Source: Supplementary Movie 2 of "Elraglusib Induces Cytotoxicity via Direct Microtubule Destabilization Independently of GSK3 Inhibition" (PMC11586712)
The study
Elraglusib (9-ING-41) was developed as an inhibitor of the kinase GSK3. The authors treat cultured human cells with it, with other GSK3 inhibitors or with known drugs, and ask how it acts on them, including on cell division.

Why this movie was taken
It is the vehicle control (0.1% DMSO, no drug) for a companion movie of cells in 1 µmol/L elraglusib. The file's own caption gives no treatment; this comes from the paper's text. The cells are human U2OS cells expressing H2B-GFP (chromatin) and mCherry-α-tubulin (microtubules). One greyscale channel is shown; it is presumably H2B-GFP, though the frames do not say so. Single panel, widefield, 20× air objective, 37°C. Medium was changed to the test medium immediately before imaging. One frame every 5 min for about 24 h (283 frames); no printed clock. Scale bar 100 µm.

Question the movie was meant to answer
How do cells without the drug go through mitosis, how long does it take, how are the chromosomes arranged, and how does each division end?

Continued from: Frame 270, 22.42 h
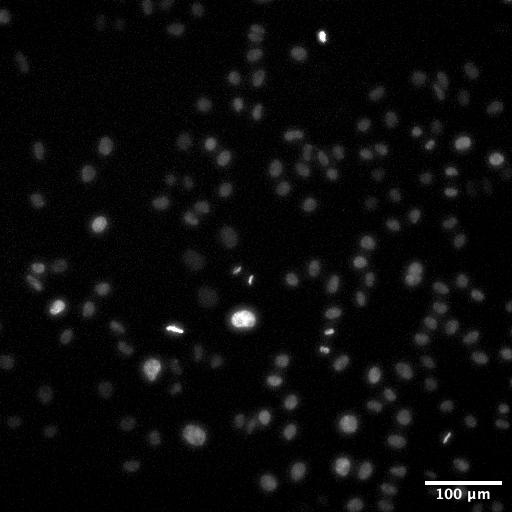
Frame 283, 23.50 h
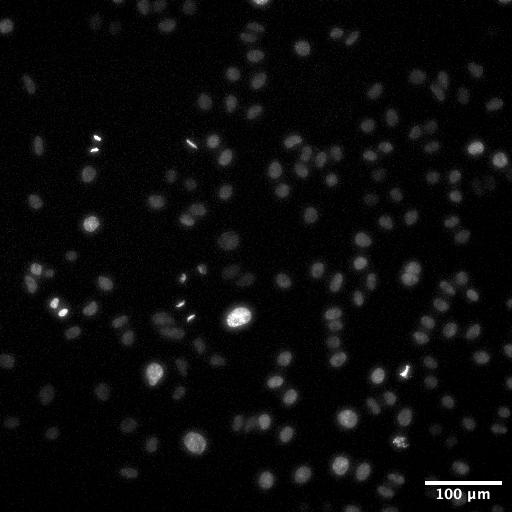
The second wave is still running: eight cells separate their chromosomes, each into two masses, and three more have condensed. The binucleate cell's long plate split by 22.58 h and left two unusually large, elongated nuclei of equal signal. That fits pooled chromosome sets shared by one bipolar spindle.

Two large, dim neighbours beside the giant nucleus show the usual pace. Both are in interphase at 22.75 h, clumped at 23.00 h and at plates by 23.17 h. One is in anaphase by 23.33 h and the other by 23.50 h, so each checkpoint releases APC/C on its own schedule. They are sisters born at about 5.1 h, giving cycles of about 18 h.

The former bar on the left condenses by 22.75 h, aligns by 23.00 h and splits by 23.17 h, about 20.4 h after its own birth. Its signal roughly doubles over that time and halves at anaphase, so it was a living, cycling interphase nucleus throughout, neither arrested nor dying.

Overall, untreated cells typically go from clumped chromosomes to anaphase in 15–25 min and show decondensing daughters within about 45 min, with occasional delays. One sister pair certainly shared a later mitosis, and another still lies in contact. The giant nucleus never divides.

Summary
These vehicle-treated U2OS cells alternate interphase growth with brief, orderly mitoses. Chromosomes condense, gather on a plate, split into two masses and decondense. The speed fits rapid kinetochore–microtubule attachment followed by checkpoint release of APC/C and cohesin cleavage, although spindle and checkpoint are unseen here. About 100 anaphases occur, none clearly multipolar. Divisions start at about 1.6 h, are most frequent around 4.5–5.5 h, nearly stop between about 9.1 and 13.1 h and continue from about 13.9 h to the end. Visible nuclei more than double, from about 65 to 170, mainly through division, though cells may also enter or leave the field. An exceptionally large cell (5.8–6.8 h) and a probable binucleate cell (13.1–14.2 h) each take about an hour yet divide in two. The bright bar-shaped nucleus seen from 9.25 h is an interphase nucleus: born near 2.7 h, it divides normally at about 23.1 h. I found no convincing apoptosis or mitotic arrest.

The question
The movie answers the chromosome part clearly. Untreated cells usually go from clumped chromosomes to anaphase in 15–25 min (median 20 min in 68 divisions, sampled every 5 min). Plates are narrow and straight, roughly 12–19 µm long, and most split within 10–20 min into two masses. The 17.17 h frame shows sharp plates; 23.50 h shows clumped chromosomes, a plate and anaphase pairs together. Good full sequences run at 4.42–5.42 h and 7.75–8.75 h. Exceptions are off-plate chromosomes at 6.42 h and a few hour-long mitoses. Endings are answered only partly: two nuclei re-form, but cytokinesis and spindle poles are not visible, and not every division leaves two cells. Sisters from 2.75 h rejoin and later share one plate; sisters from 7.58 h also rejoin and stay in contact, so they are possibly binucleate. Drug effects need the companion movie.

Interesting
First, the movie shows a binucleate cell's whole history. Its sister nuclei separate at 2.75 h, reach about 38 µm apart, touch again by about 6 h, condense together at 22.17 h and form one 23 µm plate that splits into two large nuclei by 22.58 h. Cytokinesis failure followed by one bipolar spindle would turn binucleation into heritable polyploidy; in other human cells, regressed bridges give binucleate cells, and their bipolar divisions can yield near-tetraploid daughters (PMC5355243). I am confident that both nuclei shared one mitosis, moderately sure of the cause; sister fusion is the alternative. A membrane or midbody marker, centrin and chromosome counts would test it.

Second, mitoses came in two waves around a lull. Only two anaphases occur among about 100 nuclei in 4 h, where followed cycles of about 16–20 h would predict about 15. First-wave daughters return from roughly 18–20 h onward, so they cannot explain the restart near 14 h. Partial synchrony from plating or the medium change is a guess from one field; FUCCI imaging with and without a medium change would test it.

Third, the giant bright nucleus never divided, while its large counterpart did at 6.83 h, leaving a lobed daughter. The giant comes from the compact, angular nucleus at 0 h, but its early spreading was shared by the whole population, so it is no evidence for mitotic slippage. Its total signal rises by about half over the movie, so it may be growing or replicating slowly rather than senescent. My confidence is low; earlier imaging, EdU, p21 and DNA content would help.

